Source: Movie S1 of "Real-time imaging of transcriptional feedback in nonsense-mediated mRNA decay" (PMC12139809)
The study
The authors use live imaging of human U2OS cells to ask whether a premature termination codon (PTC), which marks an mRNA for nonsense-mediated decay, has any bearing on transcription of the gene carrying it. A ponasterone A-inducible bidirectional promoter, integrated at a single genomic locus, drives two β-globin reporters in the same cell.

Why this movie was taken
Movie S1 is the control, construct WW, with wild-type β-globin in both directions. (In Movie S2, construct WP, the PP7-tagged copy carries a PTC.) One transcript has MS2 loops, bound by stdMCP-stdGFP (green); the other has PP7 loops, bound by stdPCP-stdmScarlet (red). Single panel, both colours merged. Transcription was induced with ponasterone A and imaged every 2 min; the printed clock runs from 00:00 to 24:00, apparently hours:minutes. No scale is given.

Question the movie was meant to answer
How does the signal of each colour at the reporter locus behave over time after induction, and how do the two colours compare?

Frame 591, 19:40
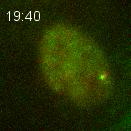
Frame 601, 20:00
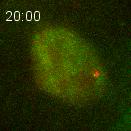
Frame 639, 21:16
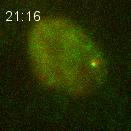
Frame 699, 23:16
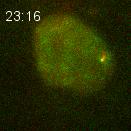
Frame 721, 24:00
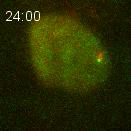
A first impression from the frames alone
The two nascent-RNA signals become separate bodies late in the movie. Seen: for much of the day PCP-mScarlet overlaps or caps MCP-GFP. From about 19:52, and clearly at 21:12, 21:56, 23:20 and 24:00, it forms its own lobe beside a compact MCP-GFP point. At 23:16 it is a streak with MCP-GFP at one end. The offset direction changes while the nucleus hardly rotates, so fixed channel misalignment is unlikely to be the whole cause. Established: genes sharing a promoter lie only kilobases apart, normally too close to separate in a widefield-like image. Inference: (a) finished PP7 RNA may collect in a body beside the gene; (b) the locus may decondense after hours of activity; (c) the locus may have replicated during these 24 h, with one sister copy firing mostly MS2 and the other mostly PP7. The third idea is not in the notes and would also explain why the gap widens late.

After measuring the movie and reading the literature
Control gene's red RNA spot stretches late
In one cell that appears to be the control with two normal gene copies, the red RNA spot lies on the green one for most of 20 hours, then lengthens and shifts to one side while the green spot keeps its size, resembling the shape the paper describes as specific to a faulty (nonsense) message.

What could not be tested comes first: there is one control cell, no DNA or S-phase label, no bead correction, and only compressed projections. The shape change is seen; its cause is inferred.

Two genes driven from one promoter should look like one spot. For most of 20 hours they do. Frames with a red-green gap above 2 pixels number 12 of 285 before 19 h and 41 of 61 after 20 h; at matched brightness, 1 of 128 and 27 of 39. Two filters put the change at 20.0-20.3 h. Smaller steady offsets of about 1 pixel appear near 7 and 14 h. The late offset holds its direction within each hour but swings about 70 degrees while the nucleus turns about 11, which fixed misalignment cannot do.

These are not clearly two bodies. The red spot grows to 33.5 px from 18-19.5 px just before, or from 21-23 px earlier in the day; green stays at 17.5-20 px. Red still covers the green point in 42 of 45 split frames. The red side lengthens, and its centre moves.

The companion movie shows a similar compact green dot beside a red streak for almost the whole day, matching the paper's WP construct. The paper reports this shape and calls it PTC-specific. On closer view, its own Fig. 2A shows a WW site with green and red side by side, about 0.8 um. So a WW offset is already printed; the part left as new is its onset and red lengthening after 20 h, in one cell. The paper plots intensity, not separation against time.

For cause, a one-sided PP7 stretch or lingering PP7 RNA fits best, at about 60%. Total red does not rise above its 10-14 h level, so redistribution is possible. The sister-copy idea is more open than I first said. My original test for a second green spot missed planted ones and is withdrawn. A gentler test, which recovers 41-44 of 45 full-brightness spots planted 4-5 pixels away, finds 2 of 45 in the real frames; half-brightness spots would mostly escape it. Green is also slightly stronger on the red side in 42-45 of 45 frames, unlike WP, which a weak second MS2 site or shared RNA could give. I put sister copies at about 17%.

The next test is cheap: measure red length and red-green distance over 36 h in the existing WW cells, then swap the tags and label the locus DNA. If several WW cells lengthen late, 'PTC-specific' should become 'PTC-enhanced'. If none do, this is one odd cell.

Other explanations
(1) Replicated sister copies with unequal firing (finder's idea c): about 17%, raised on re-check. My first test ('no second green peak', 0/45 and 0/190) is withdrawn: with a synthetic second green spot of full brightness added, it found only 0-3 of 45. A more lenient peak test finds 28/45, 41/45 and 44/45 full-brightness spots at 3, 4 and 5 px and 2/45 in the real frames, so an equally bright second MS2 spot at 4-5 px is unlikely in most frames; at half brightness it finds only 2-14/45, so a weaker one is not excluded. The green excess on the red side fits a weak second spot. For: no mitosis in 24 h; nuclear area 3956 to 4577 px, ambiguous. Against: red spans both positions; WP is split from the first hours.
(2) A stretched site already present along z, later tilted into the plane: about 12%. Data are maximum projections. It would have to stay vertical for most of 20 h.
(3) Mislabelled construct (really WP): about 5%. Against: 20 h of balanced overlap, other file has the WP pattern.
(4) Misregistration or motion between channels: about 4%. Against: coherent 4 h, swing of about 70 deg, only red changes shape. My nuclear-texture registration drifted (-3 to +2 px) and is not usable either way.
(5) Defocus or compression: about 2%. Defocus should widen both colours; split survives coarse filtering.

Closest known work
Nearest: PMC12139809 (opened; figures above). Same: reporter, red streak with compact green end (WP), and one still of a WW red-green offset of about 0.8 um (Fig. 2A). Left as new: in one apparent WW cell the offset and red lengthening begin at about 20 h, after long overlap.
PMC8664836 (passages): same constructs, fixed smFISH at 24 h; passages seen do not give site shape.
PMC10582334 (passages): highly expressed genes of about 80-280 kb expand into visible transcription loops; same principle, far longer genes.
PMC6447362 (passages): UPF1 depletion in Drosophila causes mRNA retention at gene loci; different system, no time course.
PMC2902512 (passages): splicing-defective beta-globin RNA poorly released from its site in Drosophila cells; here the RNA is nominally wild type.
PMC10425840 (passages): sister chromatids resolve in G2; makes the sister rival possible, no transcription-site data in passages seen.
PMC3366927 (abstract opening only): nuclear effects of nonsense codons disputed.

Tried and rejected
Withdrawn: the second-green-peak test of a check, blind to planted spots (0-3/45 found). Rejected as unreliable: nuclear-texture registration. Found nothing: link between separation and brightness (0.05 green peak, -0.08 red peak, 0.15 integrated red). Rejected as main causes: fixed misalignment, defocus, compression. Dropped wording: red 'nearly doubles' (only against 16-20 h), green 'never' at the red lobe, and WW as 'one compact blob' in Fig. 2A. Searches on two-colour reporter site separation and replicated live sites gave no match in titles or openings.

